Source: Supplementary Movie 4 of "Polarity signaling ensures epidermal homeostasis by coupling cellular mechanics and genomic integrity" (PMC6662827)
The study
The authors delete Par3 in the mouse epidermis, study the skin and primary keratinocytes (the main epidermal cells) grown from newborn mice, and ask what Par3 does in cell division, cell mechanics and cell fate.

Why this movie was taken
It is one of a set comparing control and Par3-knockout keratinocytes under different treatments. Here the cells are Par3 knockout, treated with 1 nM Calyculin A, a phosphatase inhibitor used at low dose to raise myosin activity, added 1 h before imaging. Calcium had been raised for 24 h beforehand so that the cells formed contacts with each other. The cells express H2B-GFP, a fluorescent histone that labels chromatin, shown in grey; cell outlines are not labelled. Single panel, 20x objective, one frame every 10 min, clock printed from 0 to 800 min. Scale bar 50 µm.

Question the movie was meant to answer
How do Par3-knockout keratinocytes divide when treated with Calyculin A, and what does their chromatin look like during and after each division?

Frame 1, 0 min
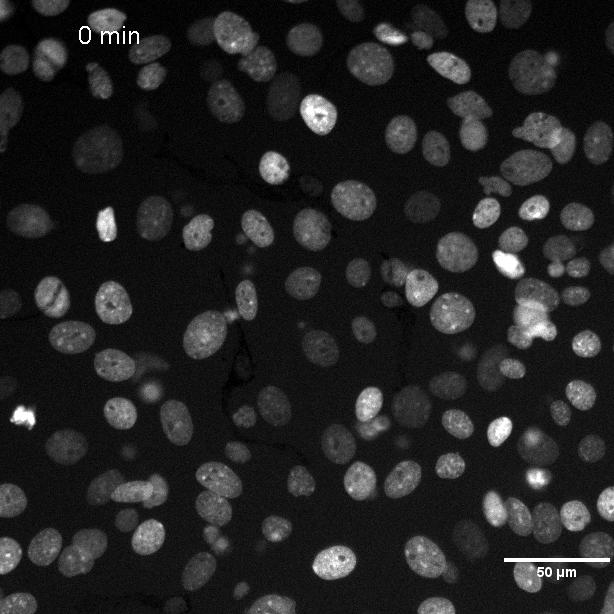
These are mouse keratinocytes lacking Par3, a polarity scaffold that normally helps organise cell contacts and the cortex. A day in raised calcium lets such cells engage cadherin junctions, couple their actomyosin cortices and begin differentiating and stratifying. A dividing keratinocyte has to round up, stiffen its cortex, anchor its spindle and share its chromosomes equally. Calyculin A blocks the PP1 and PP2A phosphatases, so myosin light chain should stay phosphorylated and contractility should rise. The movie probes whether divisions proceed faithfully under that condition; because these phosphatases also act on mitotic proteins, myosin need not explain every effect.

An hour into treatment, most cells are in interphase: H2B-GFP fills smooth oval nuclei, with bright spots that are probably the clustered pericentromeric heterochromatin typical of mouse cells, and dark holes where nucleoli exclude chromatin. Nuclei differ widely in size, which may reflect ploidy, cell-cycle stage or flattening, and in brightness, which partly reflects reporter level and focus. Some overlap, consistent with cells starting to layer. A few are lobed or sit beside small chromatin bodies, possibly micronuclei or death fragments from before filming. A few compact, intensely bright masses could be mitotic or pyknotic; only their next steps will tell.

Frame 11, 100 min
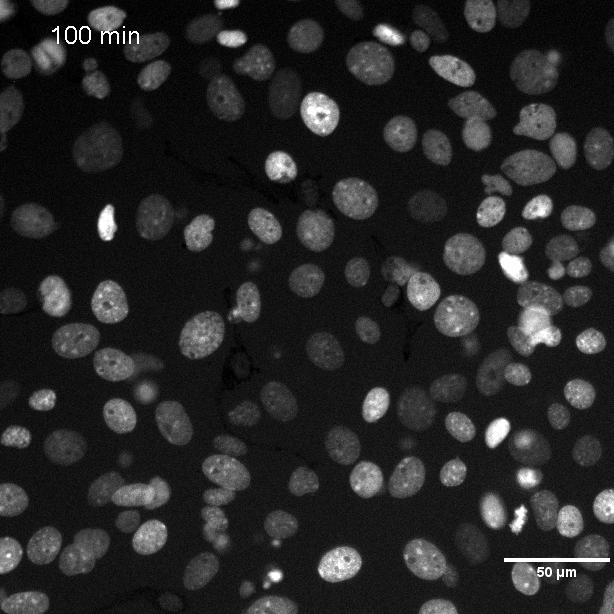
Division is proceeding in these Par3-null cells despite the phosphatase inhibitor: three reach chromosome separation and a fourth is in mitosis. The compact mass at the left edge was indeed mitotic. At 10 min it opened into a ring stretched along its division axis, probably early anaphase with sister masses still joined at their edges, and by 20 min it had split; its daughters now have oval, textured nuclei as chromatin decondenses. Near the lower left, a cell condensed its chromatin by 20 min, aligned it by 50 min and separated it by 60 min. Another at the top went from prometaphase at 50 min to anaphase at 80 min, so the spindle checkpoint was probably satisfied without long arrest. Separations look roughly equal, but the top division left a tiny chromatin body between its daughters by 90 min, probably a lagging chromosome or fragment that could end as a micronucleus. At lower right, a cell condensed around 70 min and now holds a ragged plate, probably still aligning.

Several bright compact nuclei never progressed, arguing against normal mitosis; some are probably pyknotic. One fragmented chromatin cluster travelled tens of micrometres, probably loose apoptotic debris drifting across the layer.

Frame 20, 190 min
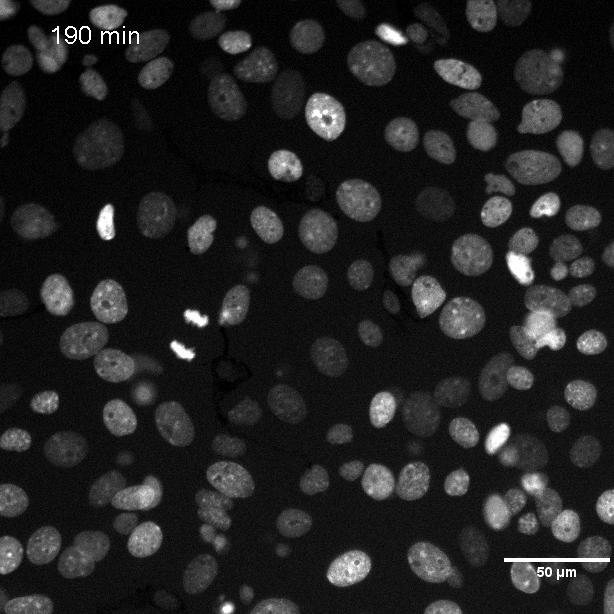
Two more Par3-null cells have entered mitosis and completed chromosome separation, so the inhibitor still permits the whole sequence. In both, chromatin condensed into threads by 120 min and collapsed into an irregular mass by 130 min, probably as the nuclear envelope broke down and spindle microtubules captured the chromosomes. Both had a plate by 160 min. The dimmer cell then separated its chromatids, and by 180 min its daughters were already small, decondensing nuclei. The cell with the larger, brighter nucleus still held its plate at 180 min and was in anaphase only at 190 min. Its extra delay could reflect more chromosomes to attach, slower checkpoint silencing or ordinary variation.

The ragged plate at lower right separated by 120 min and now has two textured daughter nuclei. Each pair looks roughly equal, without obvious bridges or laggards, and separated largely within the layer's plane. The persistently compact nuclei remain unchanged, further evidence against mitosis.

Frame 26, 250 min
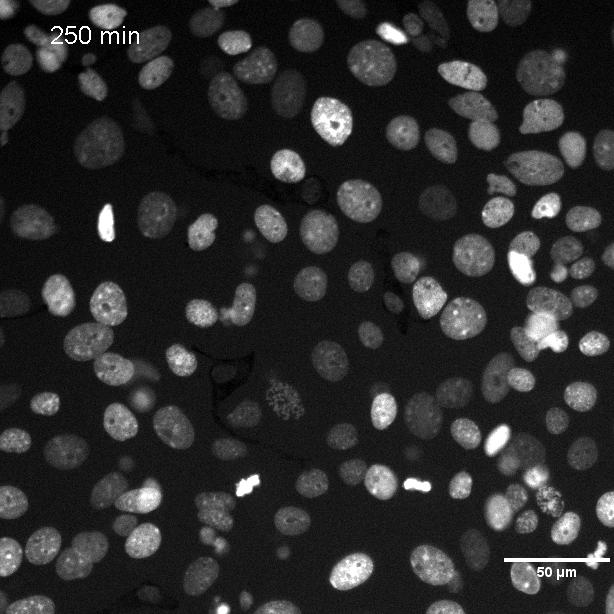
Five Par3-null cells enter or advance through mitosis together, while the pair in anaphase at 190 min has finished rebuilding nuclei. Those daughters rounded up by about 220 min and are now similar-sized, textured and farther apart, with no visible bridge.

In the lower centre, two cells show threadlike chromatin at 220 min, then a chromosome ring at 230 min, probably chromosomes arranged around the young spindle after envelope breakdown. Both have compacted by 240 min. One had a small piece off its plate that is gone by 250 min, probably a late chromosome congressing; the other's plate remains ragged. At the lower-right edge, a cell condensed at 220 min still holds an irregular mass, so its alignment is slower or its plate is tilted. A dim central nucleus and one at lower right have just resolved into threads.

This cluster may be chance. Inhibiting PP2A-type phosphatases can promote mitotic entry, but plate formation argues against mere premature condensation.

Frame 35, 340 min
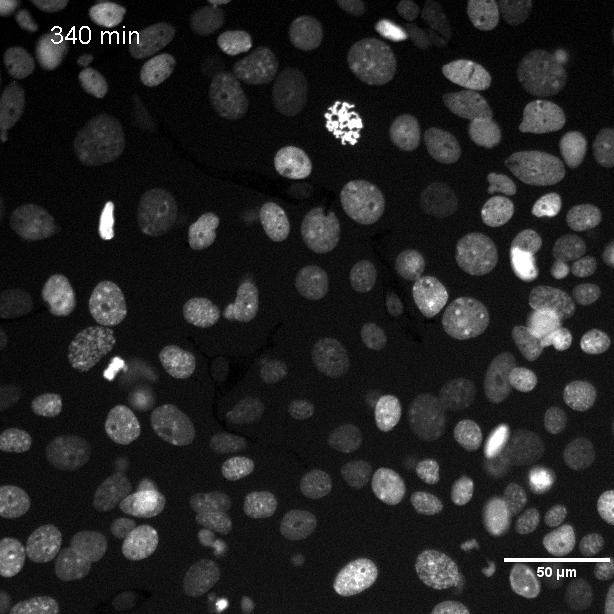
All five Par3-null cells in mitosis at 250 min have reached chromosome separation, so none was held in arrest. Both lower-centre plates entered anaphase by 260 min. One of them showed sister masses still joined at their edges, probably trailing chromosome arms or brief bridges; these resolved by 270 min, though one daughter nucleus is now becoming notched. The edge cell, slow to align, finished by 270 min. The dim central cell and the lower-right cell both separated by 290 min. The lower-right pair looks similar in size as it parts, before one daughter overlaps a bright out-of-focus nucleus from 300 min. The other daughters are decondensing, roughly equal in size.

New entries continue. A dim lower-right cell condensed by 310 min and is in anaphase at 340 min; a left-side cell went from threads at 320 min to a plate, while its neighbour is becoming granular, probably prophase. The large bright nucleus began condensing around 300 min and only now has discrete scattered chromosomes: a slower prophase, perhaps reflecting higher DNA content.

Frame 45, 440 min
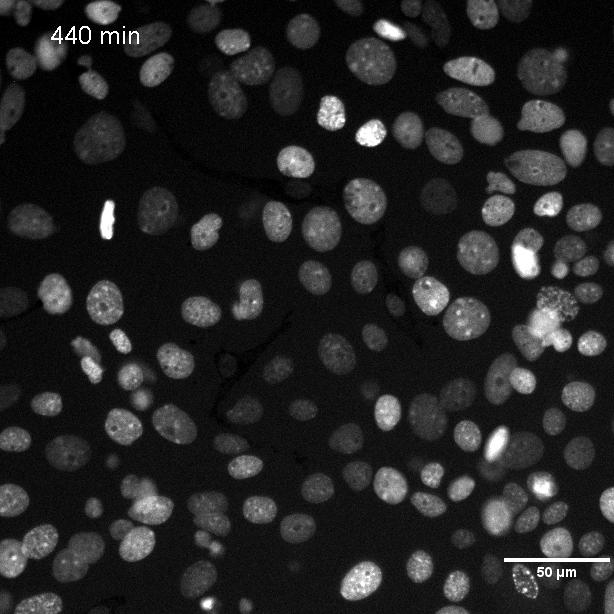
Mitosis keeps reaching completion in these Par3-null cells, though at different speeds. The brightest cell gathered its scattered chromosomes into a compact mass by 350 min, entered anaphase at 370 and separated by 380, so slow prophase did not become mitotic arrest. A granular nucleus near the scale bar formed a chromosome ring at 360 min and had separated by 400. A dim lower-left cell went from threads at 390 min to separated masses at 420 min.

The left-side prophase cell stayed ragged from 360 to 410 min, formed a plate by 420 and separated by 430, probably reflecting slower chromosome alignment. Its neighbour divided at 360 min: one daughter is clear, while the other most likely lay against the ragged chromosomes, then passed out of focus on the opposite side of the old plate and is now returning as a dim, lobed nucleus. That fits a bipolar division with a tilted axis.

The notched daughter nucleus is still indented, so that defect has lasted almost three hours after its joined anaphase. A right-side nucleus is resolving into threads, probably prophase. The spotted nucleus near the scale bar is more likely dying than dividing: its chromatin gathered at the nuclear rim by 410–420 min, then broke into beads by 430 as the nucleus shrank, a pattern typical of apoptosis.

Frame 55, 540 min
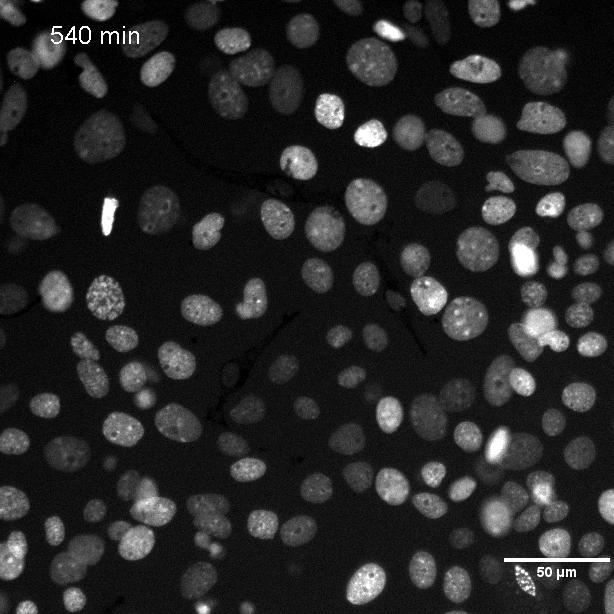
Five Par3-null cells divide over this interval, so contractile stress from Calyculin A, if present, still allows spindle assembly and chromosome separation. The right-side prophase cell is fast: threads at 440 min become a plate by 460 and two daughters by 480, now round, similar-sized nuclei. Two lower-left cells condense by about 450–460 min and separate by 500 and 510; the lower one first has a stray piece off its plate, gone by 490, and short chromatin tails as its daughters part.

The dim central cell condenses at 480 min and is ragged at 490, but holds a plate by 500. Its sister masses still look uneven at 510, probably with trailing arms, yet compact by 520 and now form two small nuclei, so this is an ordinary bipolar division at ordinary speed. A dim cell at upper right is ragged at 490 min, gains a plate by 500–520, then separates by 530. At the top edge a further cell condensed at 520 min and now holds a plate.

A left-side nucleus has become coarsely granular, probably prophase. The spotted nucleus near the scale bar has narrowed around persistent chromatin beads, as expected if it is dying. The bright bar at left resembles a plate but never splits. It began as a broader, tapered nucleus and narrowed slowly, from about 9.5 to 7.3 µm, over hours; plates here form within tens of minutes, so slow pyknosis is likelier than mitotic arrest.

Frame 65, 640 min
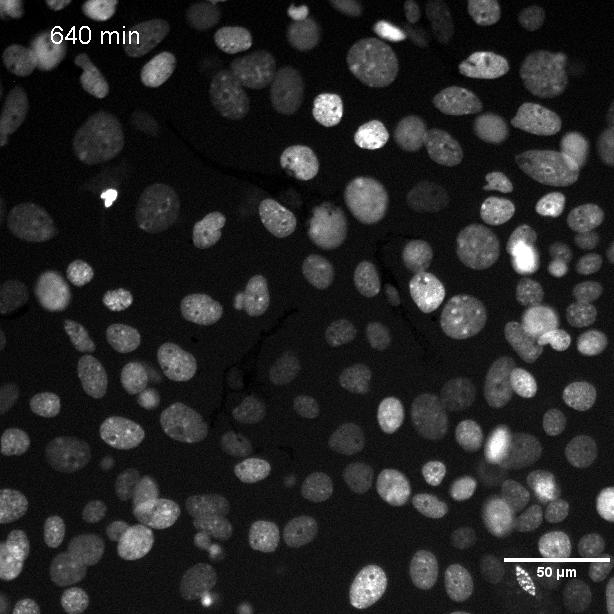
Three Par3-null cells complete or finish division while another's condensed chromatin breaks up, most likely by apoptosis. The left-side granular nucleus was indeed in prophase. By 560 min its chromosomes form an irregular mass with a small piece off the side, probably a late-congressing chromosome. The mass stays ragged at 570 but is a compact plate at 590. At 600 the separating sets are still joined by strands along both edges, probably trailing arms or brief chromatin bridges; by 610 they are clear of each other, and both daughters have regained textured, similar-sized nuclei by 640.

At the top right edge, a plate separates between 550 and 560 min, and the daughter inside the field rebuilds a small round nucleus by 590. Farther along the top edge, a curved, condensed chromatin mass enters view at 630 min and is starting to decondense at 640, probably one daughter of a division mostly outside the field.

The bright bar turns lumpy by 550–560 min, splits into rounded globules by 590, and collapses into a small dense remnant by 640. Its earlier slow narrowing makes this most likely the breakup of an already pyknotic nucleus; death after a long mitotic arrest is not excluded, because its start was not filmed.

The small daughters of the central division have enlarged, so the uneven look of that anaphase did not prevent nuclear rebuilding.

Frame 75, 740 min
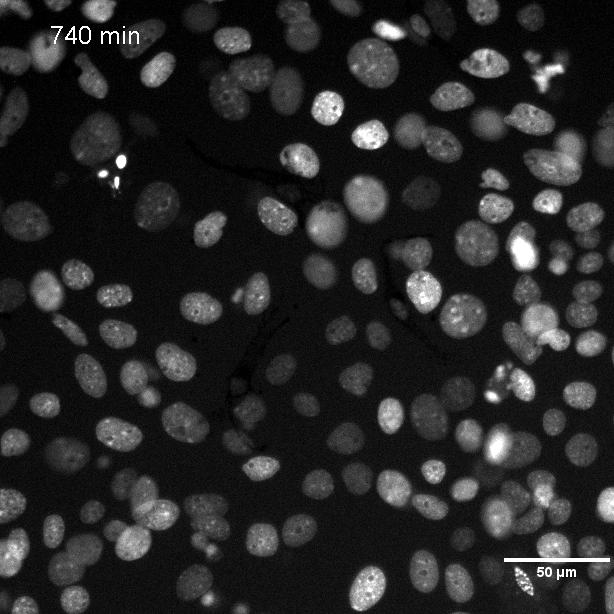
A very large Par3-null nucleus at upper right enters mitosis but does not form an orderly plate. It turns granular by 660–670 min and shows discrete chromosomes at 680. They form an irregular, open arrangement by 690–710 min, then gather by 740 into a branched mass with detached pieces. A ring can be normal prometaphase, but the branches suggest chromosomes caught between more than two spindle poles. In other cells, polyploidy often brings extra centrosomes; neither ploidy nor poles are labelled here, and slow congression or a tilted plate remains possible. An hour after condensing it has still not separated, whereas most cells here take 30–60 min.

A second nucleus, on the right, was smooth until 700 min, turns granular by 710 and coarsely threaded by 720, then has separate bright clumps at 730–740. This could be disordered prometaphase or apoptosis; chromatin gathering into rounded clumps at the nuclear edge within 20 min favours death.

The dense remnant at left breaks into three bodies, supporting apoptosis. Meanwhile, the daughters from the left-side division have enlarged and become oval, consistent with successful return to interphase.

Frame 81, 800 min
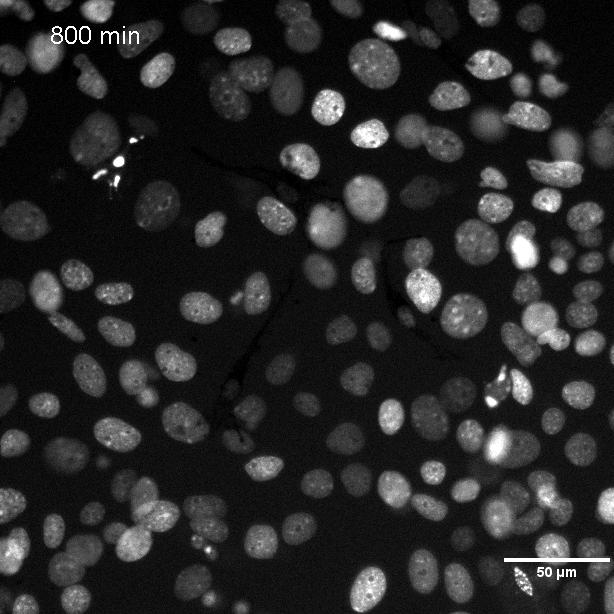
The very large Par3-null cell at upper right carries out a multipolar anaphase, strengthening the earlier suspicion of more than two spindle poles. Its chromosomes are still a branched, lumpy mass at 750–760 min, then split by 770 into three main groups. By 800 min these have dimmed and swollen into three separate, irregular nuclei, so chromatin is decondensing after mitotic exit. The daughters are probably aneuploid. Extra centrosomes or pole fragmentation could explain it. Contractile force on the spindle, drug effects on mitotic phosphatases and pre-existing polyploidy are all possible contributors, and one cell cannot separate them. With outlines unlabelled, three nuclei need not mean three cells.

The clumped nucleus on the right never forms a plate. Its chromatin ends as two dense caps around a dim, spotted body, which favours apoptosis over disordered prometaphase.

Across the movie, then, most divisions look bipolar and roughly equal, with occasional ragged alignment, death and this multipolar exception.

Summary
Par3-null keratinocytes kept dividing in Calyculin A: about 26 separated their chromosomes in 800 min. Chromatin condensed into threads, gathered as a ring or ragged mass, aligned on a plate, split, then decondensed into textured nuclei that enlarged. This implies working spindles and mitotic exit, although spindles, myosin and cell outlines were not labelled. Most took about 30–60 min from visible condensation to separation. Some were slower: the brightest cell began condensing at about 300 min and separated by 380, and a left-side cell stayed ragged from 360 to 410 min before separating by 430. Small errors occurred. Sister masses were briefly joined at their edges at 260 and 600 min, one daughter nucleus stayed notched for hours, and a tiny chromatin body was left between two daughters at 90 min. A very large upper-right nucleus condensed through 660–760 min, split into three groups by 770 and formed three nuclei by 800. Other nuclei probably died: a spotted one beaded from 430 min, the bright bar fragmented from 550 min, and a right-side nucleus collapsed into dense caps from about 730 min.

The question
Most treated Par3-null cells divided in a bipolar way into two similar-sized nuclei, with brief raggedness or trailing chromatin in some and one clear multipolar division. Anaphase is clearest at 190 min, rebuilt daughters at 440 and 640 min, and the three-nucleus outcome at 800 min. In the companion movie of untreated Par3-null cells, four of about 19 separations split three ways, each from a Y-shaped or branched plate, against one of about 26 here; a coarser look at the control movies showed none. That fits Calyculin A making division more faithful, but with one field each the difference could be chance, and nothing here reports myosin. Ten-minute sampling can miss bridges or laggards, some daughters were hidden by overlap or the frame edge, and without outlines neither cytokinesis nor tripolar cell division is proven.

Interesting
1. The nucleus that divided three ways was already very large, with a small chromatin body beside it from 0 min. It may have been polyploid with extra centrosomes and a micronucleus. I am fairly sure of the multipolar outcome, less of its origin; the small body could belong to another cell. In tetraploid mouse fibroblasts, active RhoA raised multipolar division rather than lowering it (PMC3208627), so more contractility need not protect such a cell. Test with live centrosome and membrane labels and DNA content measurements.

2. The bright bar looked like a metaphase plate before fragmenting, but it started broader and tapered and narrowed from about 9.5 to 7.3 µm over some seven hours, far slower than any plate formed here. Slow pyknosis is therefore likelier than arrest. My confidence is moderate, because its start was not filmed. Test with cyclin B and caspase reporters, or phospho-histone H3 staining.

3. Mitoses became sparser late: about 22 separations by 540 min, then four in the last 260 min, two of them at the frame edge. Calcium-driven cell-cycle exit, drug effects or light damage could explain this. My confidence is low in one field. Test with FUCCI and differentiation markers, comparing drug and light doses.

